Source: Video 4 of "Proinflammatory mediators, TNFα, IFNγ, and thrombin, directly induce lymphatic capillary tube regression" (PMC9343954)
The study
The authors culture human dermal lymphatic endothelial cells (LECs) in 3D collagen or fibrin gels, in serum-free medium with five factors (IL-3, SCF, SDF-1α, FGF-2, insulin), and test how proinflammatory mediators and drug mixtures affect the tube networks.

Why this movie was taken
The supplement lists it as the collagen control for the 48-72 h treatment period: LECs with the drug mix FIST (forskolin, IBMX, SB239063, tubacin) and no added mediators. The main text instead cites Video 4 as the culture with TNFα, IFNγ and thrombin; the supplement's list is followed here, so the treatment is not fully certain. One greyscale panel, apparently transmitted light, with no fluorescent marker; 10x objective. Cells had 48 h in the gel before filming. Images every 10 min, 48 to 72 h after setup, shown at 12 frames/s; some file frames are repeats. No printed clock or scale bar.

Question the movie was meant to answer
What happens to the LEC network and its open spaces in collagen over this day of culture?

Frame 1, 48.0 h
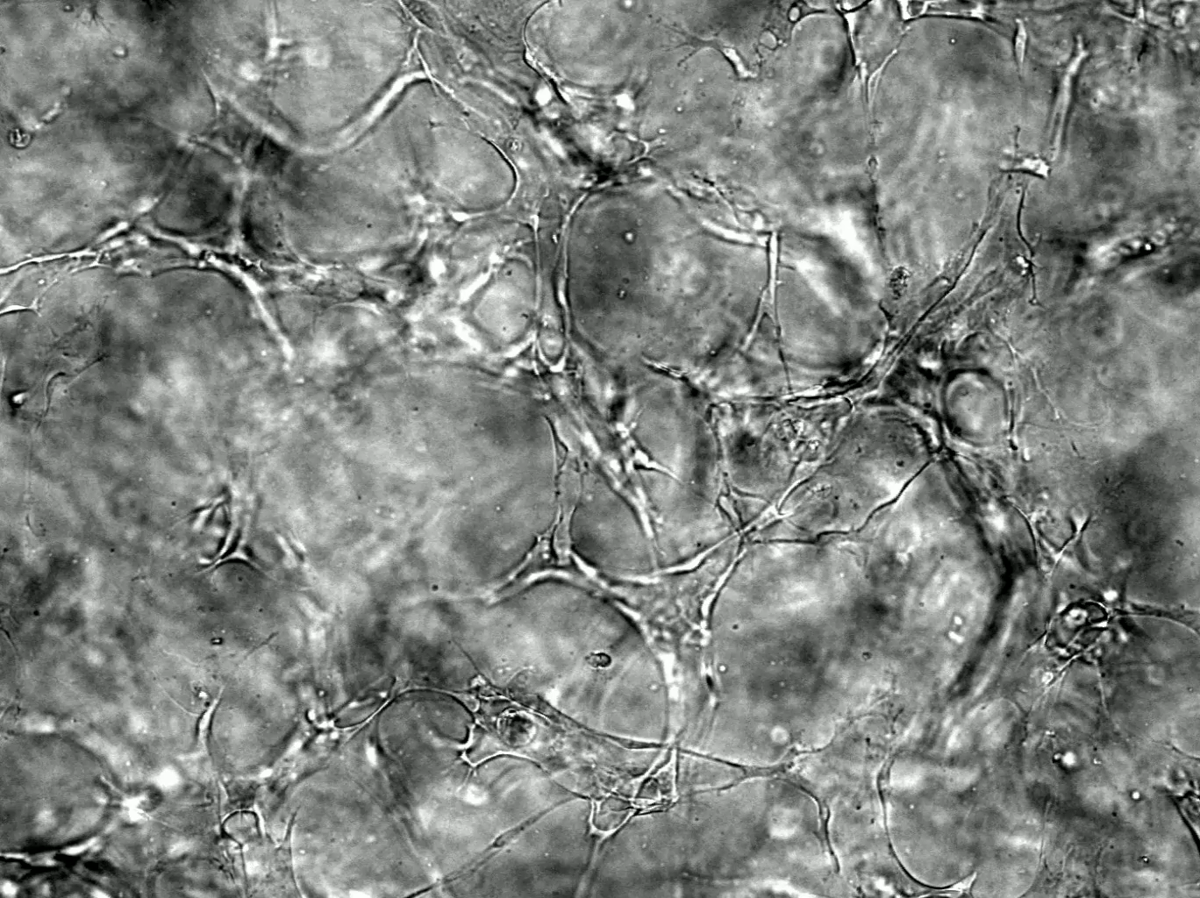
Human dermal lymphatic endothelial cells (LECs) have spent 48 h in a 3D collagen gel, and they are already organised into a branching network. In endothelial cultures of this kind, cells grip collagen through integrins, pull on it with actomyosin, and use membrane-bound proteases such as MT1-MMP to cut tunnels. Lumens open by fusion of vacuoles and are held open by microtubules and cell-cell junctions. The five factors supply survival and morphogenic signals in place of serum.

If this is the FIST culture, forskolin and IBMX should raise cAMP, SB239063 block p38, and tubacin inhibit HDAC6, preserving acetylated microtubules. Together these should favour tight junctions and low contractility. The movie then asks whether the network and its spaces persist, widen or collapse over the next day.

At present the cells form multicellular cords that meet at junctions, while thin processes with tapering, branched tips suggest continued exploration of the matrix. Attenuated, curved cell borders enclose large, smooth, rounded clear areas, which are probably lumens, although without a marker some could be gel between cords. A few granular rounded bodies may be dying cells or debris. Many branches lie out of focus, as expected of a 3D network, so disconnected-looking segments may join at other depths.

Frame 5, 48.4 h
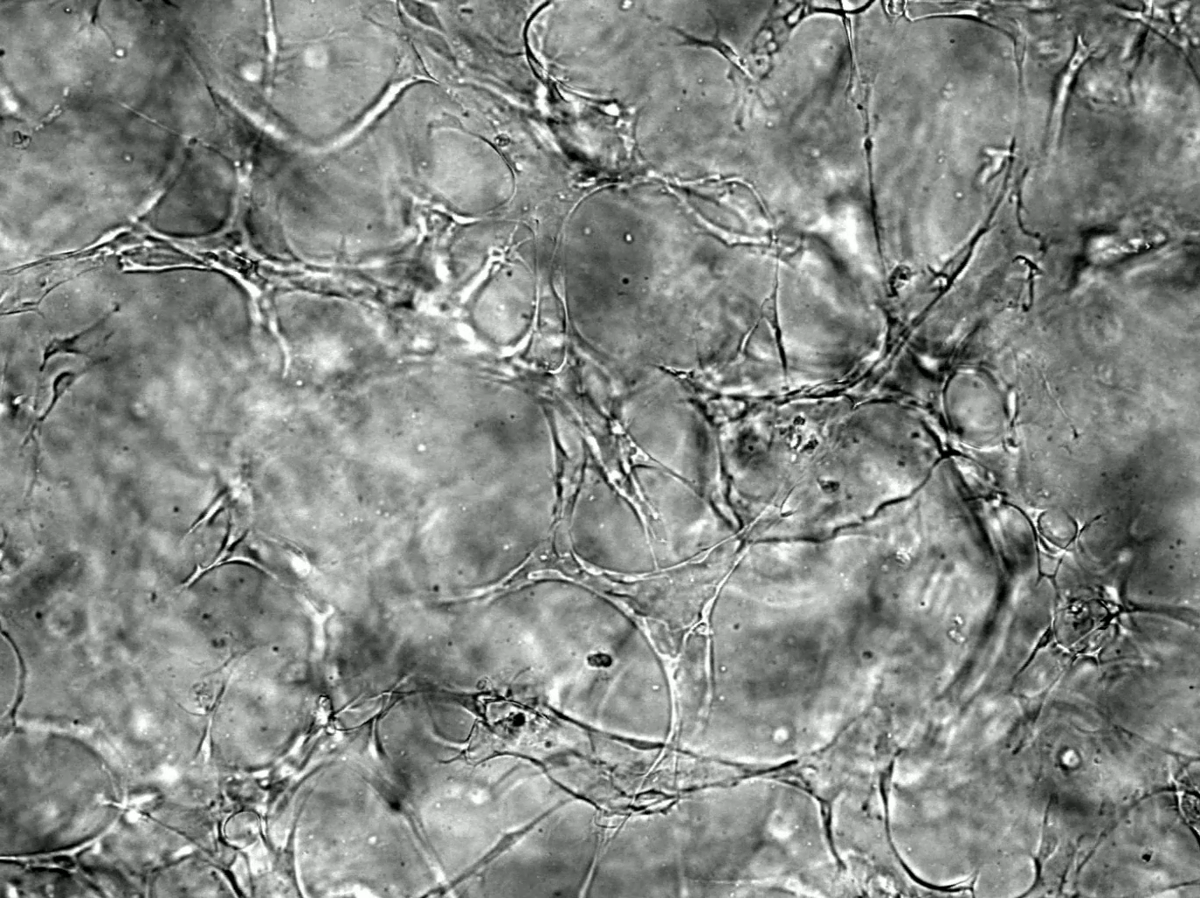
The LECs keep their network architecture over these 20-odd minutes while remodelling individual processes. The large rounded spaces and the small, sharply bounded ring beside the right-hand junction hold nearly the same size, so there is no sign yet of collapse or widening. Stable borders fit low net contractile pull, as FIST should produce, but so short an interval cannot test this.

The clearest change is in a forked process bridging a large central space: its stem becomes slender, and a small swelling appears on one leg while both ends stay attached. The cell is probably shifting cytoplasm along the strand as actomyosin and membrane tension reshape it. Above it, two strands now outline a lens-shaped gap, and toward the upper right a blunt cell end has become forked, suggesting renewed probing of the collagen. A focus shift early in the interval sharpened many branches, so their apparent emergence is not growth.

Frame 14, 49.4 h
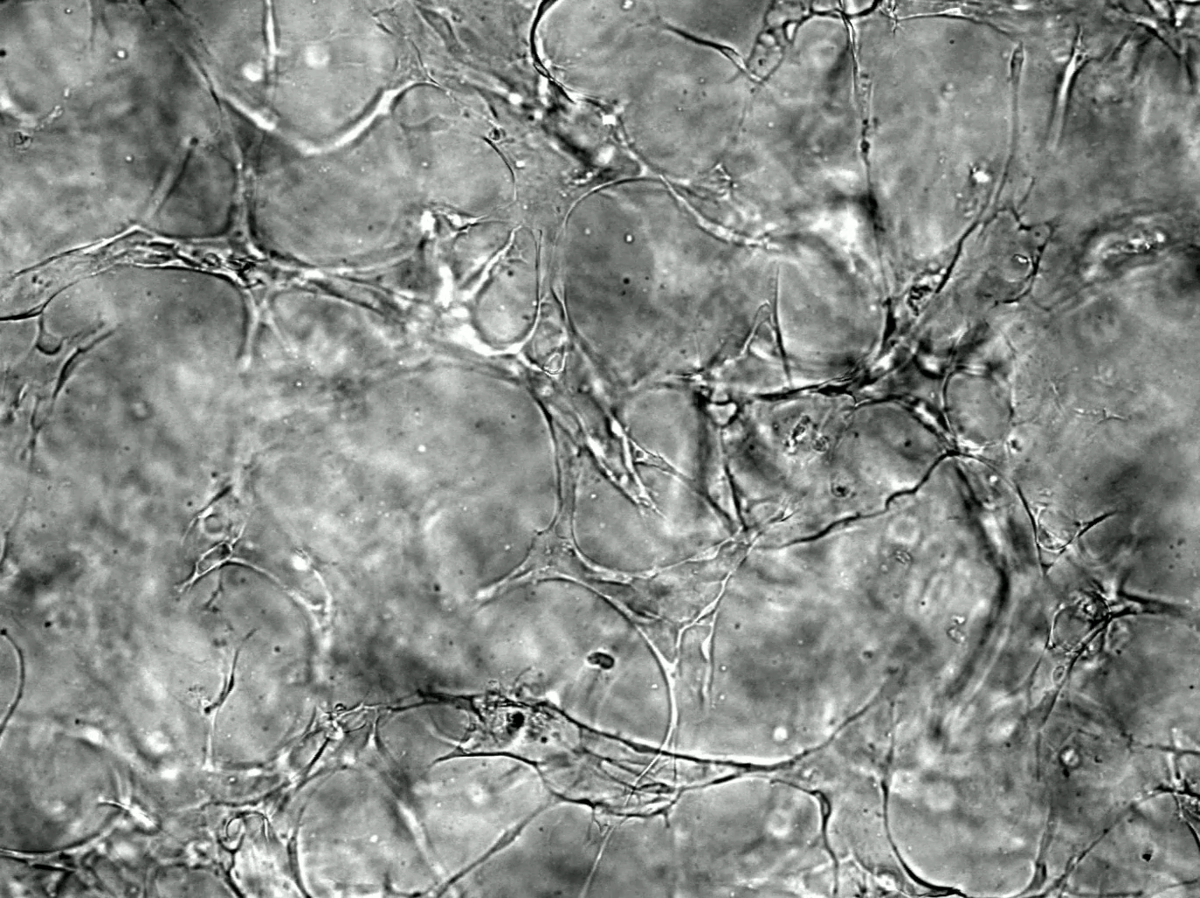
The LECs keep the network's main junctions and large rounded borders for this hour while pruning fine processes, and one divider lets go. The forked process that bridged the upper central space loses its upper attachment by 49.4 h, leaving its tip free while its two legs stay rooted in the lower cord. The two halves of that space therefore begin to open into each other. Below the central junction, a free process shortens to a blunt end, and another long tip withdraws from the arched border beneath it. Local actin disassembly and release of integrin contacts probably drive this, since the supporting cords stay in place rather than being pulled inward.

The lens-shaped gap noted earlier no longer persists, as its upper strand has disappeared, and the forked end toward the upper right has also been lost, so that probing was transient. Elsewhere, a forked cell near the top now appears joined to the beaded cord beside it, possibly a new junction.

Left of centre, several strands resolve into a thinner, smoother border around a large space, perhaps as cells align or merge along it. The right-hand ring keeps its size, although blurring prevents judging its wall.

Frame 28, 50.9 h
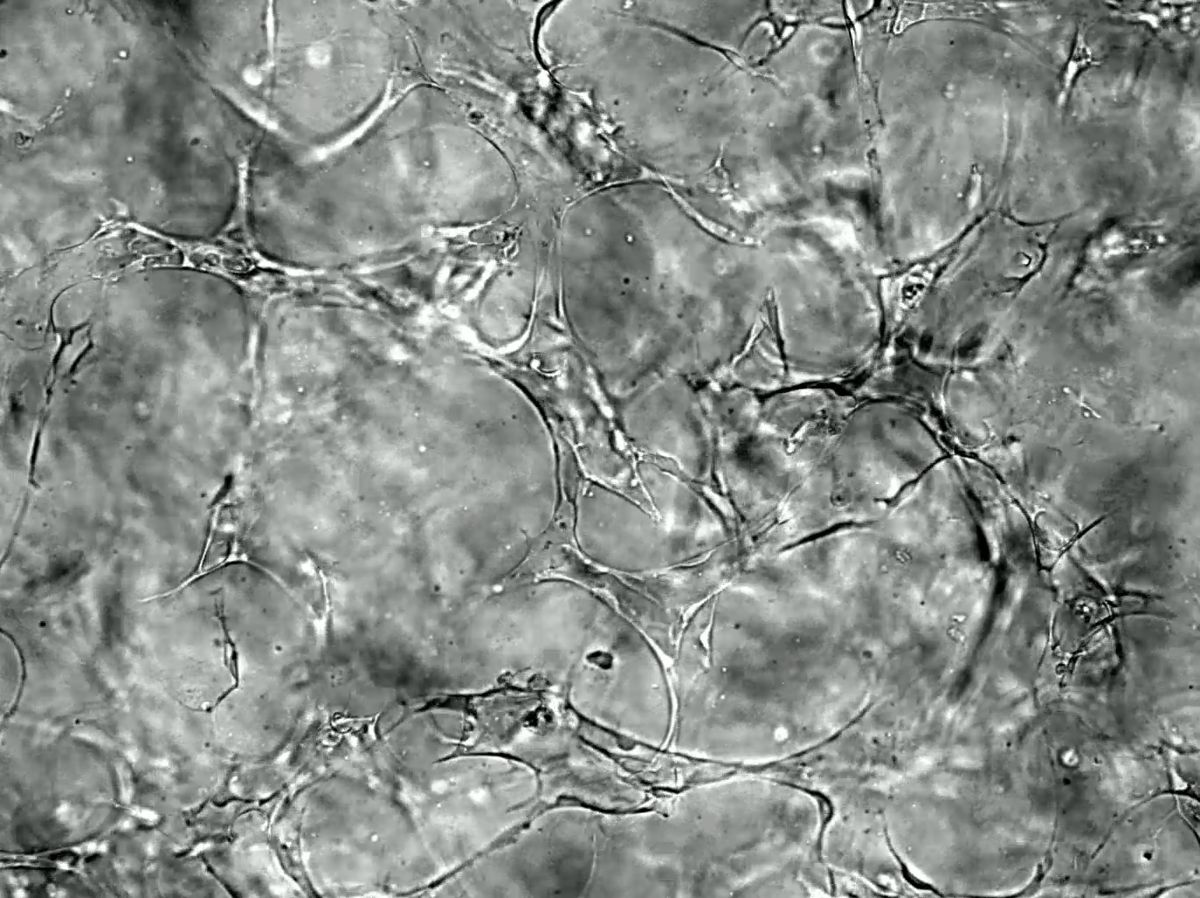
The LECs sever one of their long bridges and withdraw a divider, while the main cords stay in place. The strand joining the central-lower junction to the right-hand junction is continuous until about 49.9 h, then parts mid-span by 50.1 h. The right-hand stump stays bent and shortens only slightly over the next 50 minutes, while the other piece lies nearly straight. This lack of strong recoil suggests low stored tension or good anchorage to collagen, so two cells probably let go of each other at a thin contact, although tearing of one stretched process is also possible. Losing this bridge could let neighbouring spaces merge, if they are lumens.

In the upper central space, the forked process freed at its top draws down slowly toward the cord beneath it, so that partition is being taken back by its own cell rather than snapping.

At the left, the descending process below the main junction lengthens toward a triangular cell, whose tip reaches upward, perhaps to form a new bridge. Below that cell, an isolated cell withdraws its lower foot. The small right-hand ring is losing a distinct outer wall, through remodelling or defocus.

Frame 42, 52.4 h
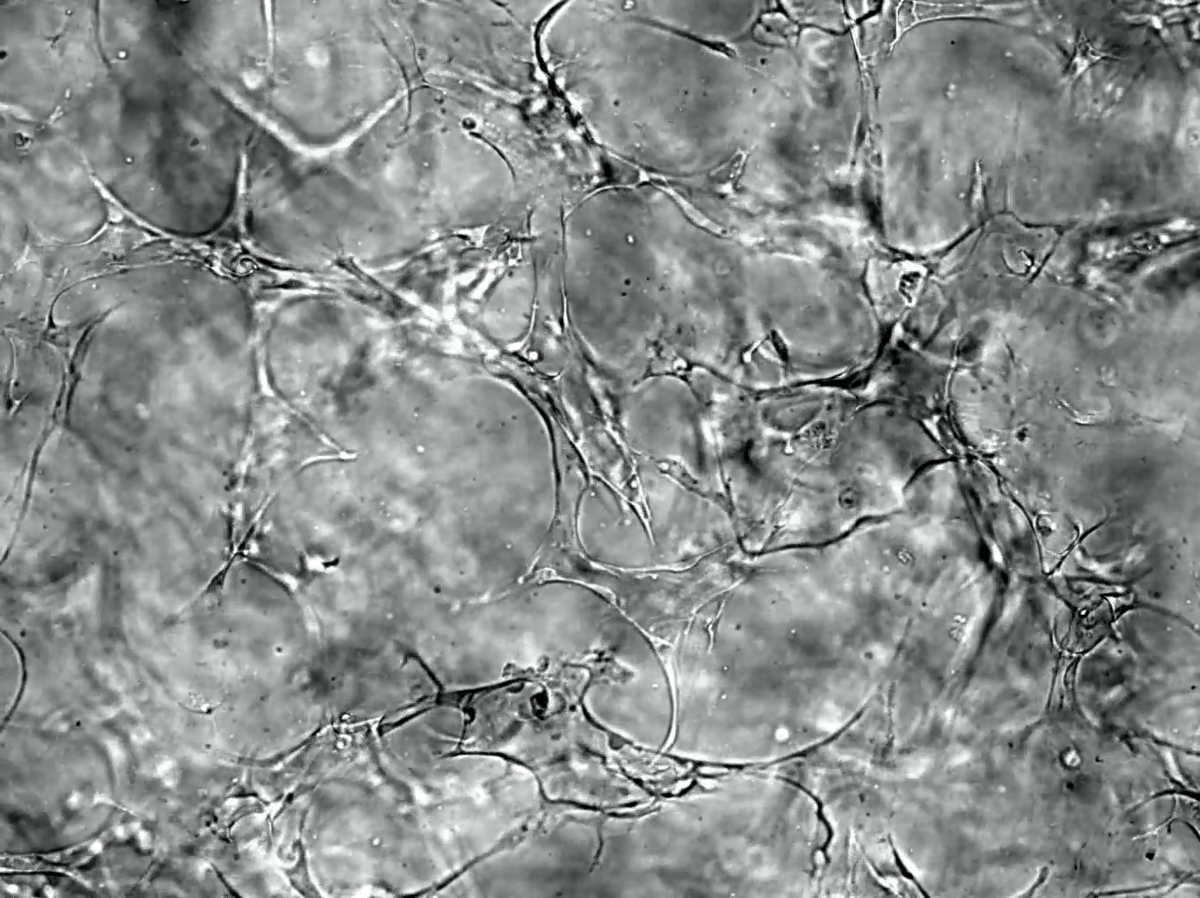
The LECs are now adding and repairing connections as well as pruning them, and the upper central space loses its partition. The forked process there sinks to a low pair of stubs on the lower cord by 52.0 h, so two neighbouring spaces become one broad space inside an outline that hardly moves. The severed bridge largely closes its gap: the straight piece becomes wavy and reaches the bent stump by 52.4 h, so the two cells have probably regained contact.

At the left, the isolated cell keeps retracting its lower end, moves up and joins the triangular cell by about 51.8 h. Such front-led, rear-retracting movement usually combines actin protrusion with rear detachment. Above them, the descending process extends and sends out a pointed branch, so this chain now appears nearly continuous with the main left junction.

A lower-cord cell sprouts a branch from about 51.6 h, with a small fork at its tip by 52.4 h. Its neighbour reaches a dark body lying in the adjoining space, which then becomes part of a granular patch. This may be uptake of debris or contact with a rounded cell.

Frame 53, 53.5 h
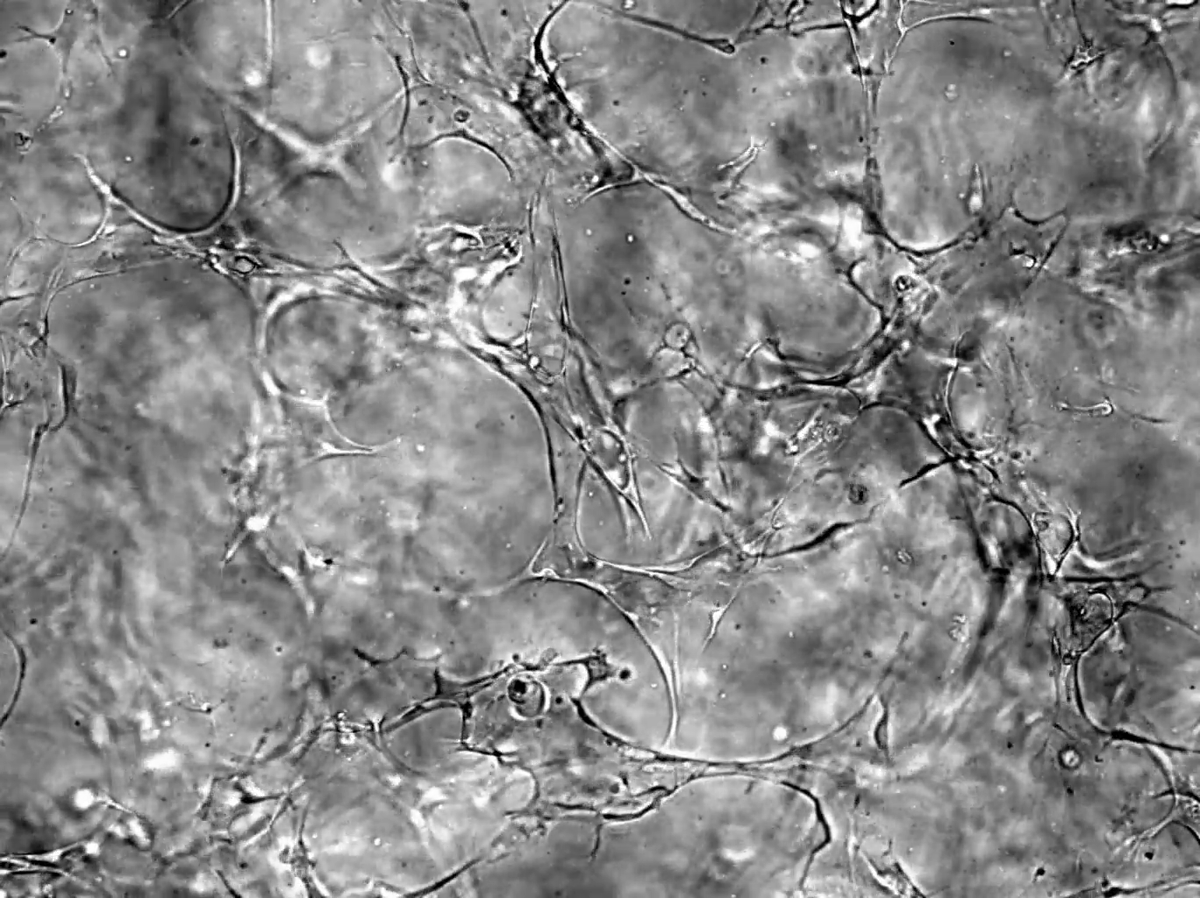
The LECs keep the main cords and large central spaces in place, but the rejoined bridge fails again. From about 52.7 h its straight piece withdraws from the bent stump and a clear gap remains at 53.5 h, so the repair was at best a weak contact that probably never matured into a stable junction. The stump stays anchored, favouring local retraction over collapse of the network.

The lower cord keeps probing: its new branch lengthens and swings outward, as expected of actin-driven protrusion. A second dark, granular body, which has sat within this cord since 48 h, now lies against a smooth, round, clear compartment that has swollen beside it. This could be a vacuole enlarging inside a LEC that holds debris, or a rounded dying cell. Further along this cord, the granular cell material between the two strands clears, leaving each strand with a smoother outline.

Near the upper left, a spiky border becomes a smooth U around its space, perhaps through cell spreading along the edge. The left chain's upper process re-routes outward, but defocus hides whether the chain remains connected.

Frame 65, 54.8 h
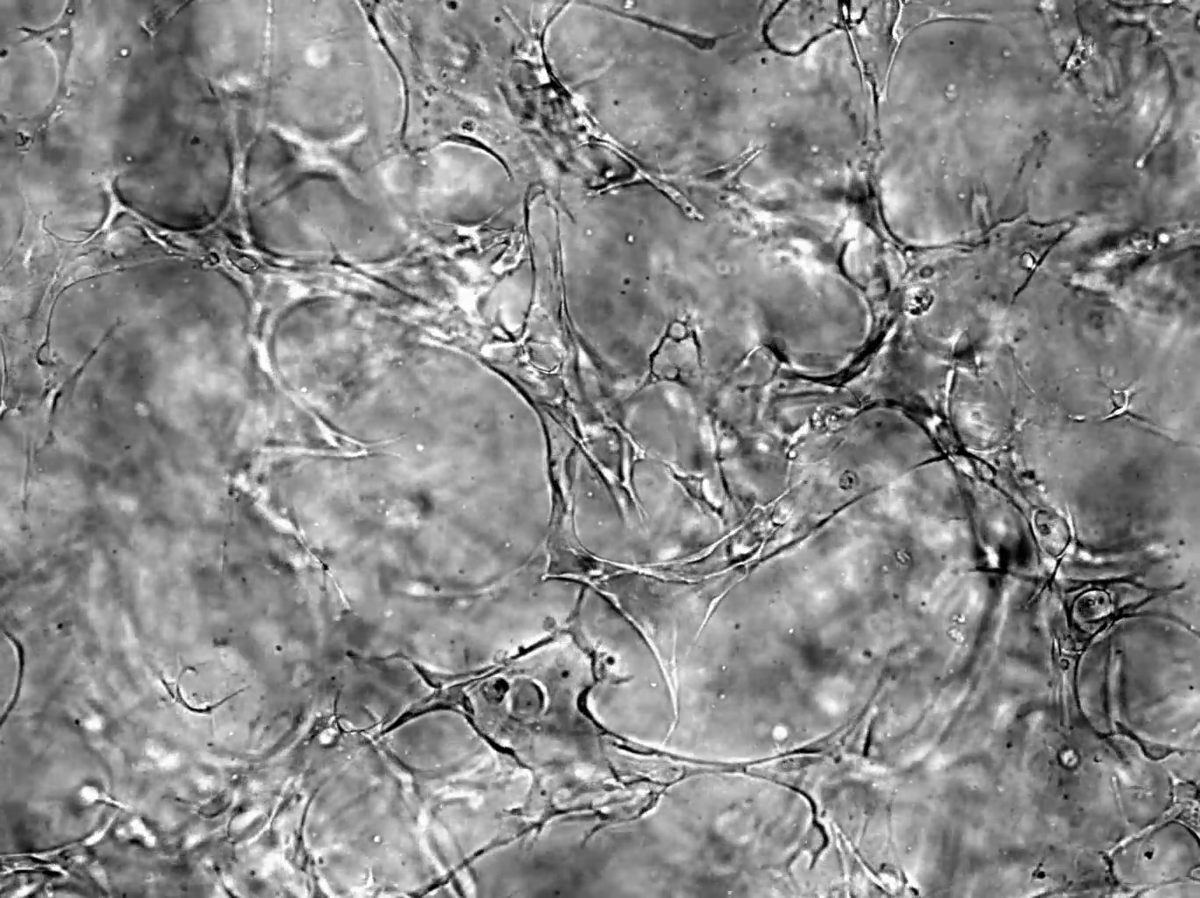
The LECs are building cross-links again, although the twice-broken bridge remains a slender one. Its two ends meet by about 53.9 h, and the strand then thins and straightens, until only a fine thread reaches the right-hand stump by 54.8 h. Contacts under tension can mature as VE-cadherin links to actin, but this thinning gives no sign of that, and overlap at different depths remains possible.

The lower cord's end extends upward and, by 54.6–54.8 h, appears to reach the central-lower junction, a new link that partly divides the space between them. Right of the central cords, a small cell reshapes from a compact ring into two legs around a triangular gap, which could be a pore or an early lumen. The round compartment in the lower cord has become a separate smooth ring beside the dark body, which fits a vacuole.

Pruning continues: the upper diagonal cord loses its connection toward the right and ends bluntly. A granular round body also shifts to the edge of the right-hand cord, perhaps a dying cell being shed. The large spaces stay open, with no general collapse.

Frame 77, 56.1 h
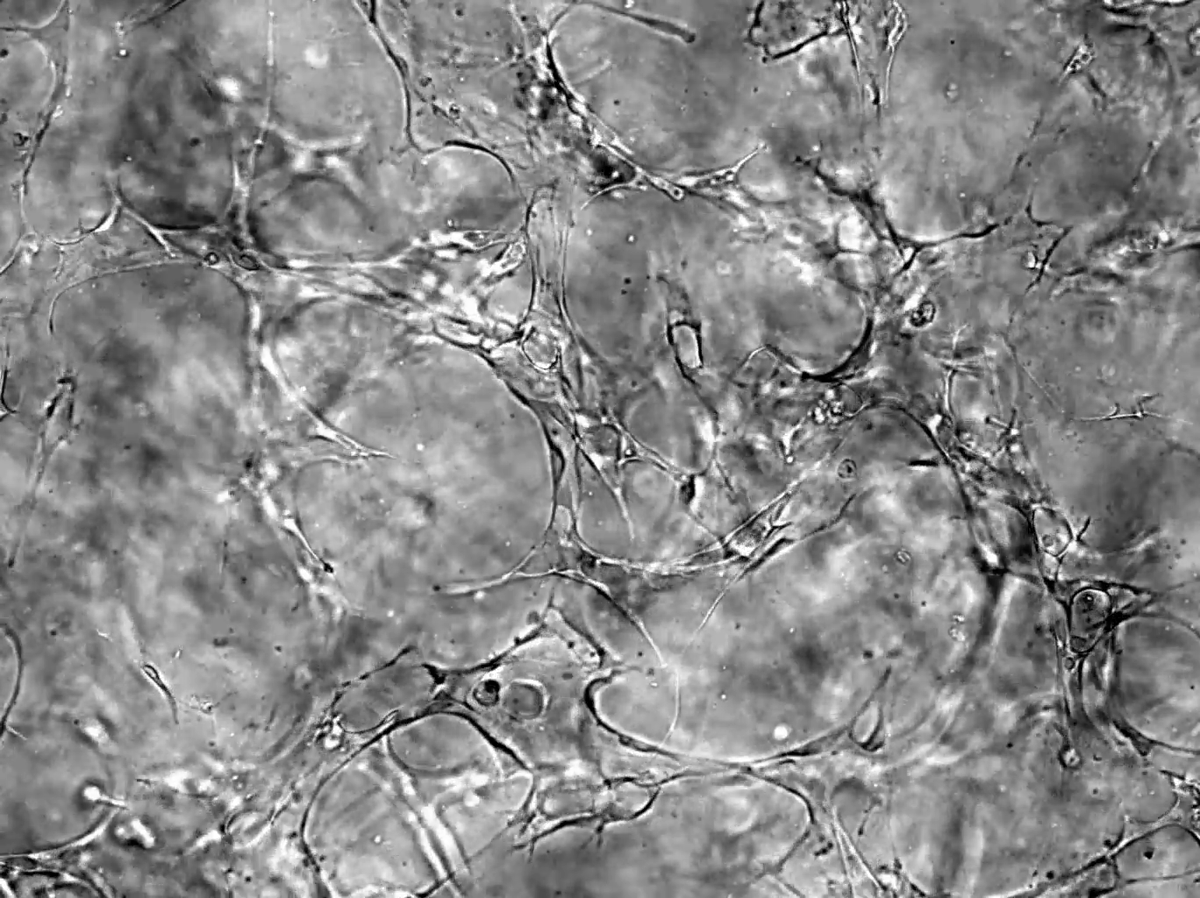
The LECs keep swapping connections while the large spaces hold their size, and the twice-broken bridge has let go again. It parts beside the right-hand junction by about 55.0 h, leaving a stub that thickens into a short rod by 56 h, while the longer piece recoils only modestly. The straightening seen before the break probably reflected tension that a weak junction could not bear.

New joins offset the loss. The upper diagonal cord's blunt end draws back, and the cord now runs into the neighbouring forked process. To its left, a descending strand meets an arched cell edge, making one continuous border. The vertical strand above the upper-right junction has detached, however, and now ends bluntly.

The small two-legged cell closes its legs around the gap, forming an elongated ring with a process trailing above. This could be an early lumen, but also just a loop around gel. Rearranging partners without spaces shrinking suggests local adhesion turnover rather than network-wide contraction.

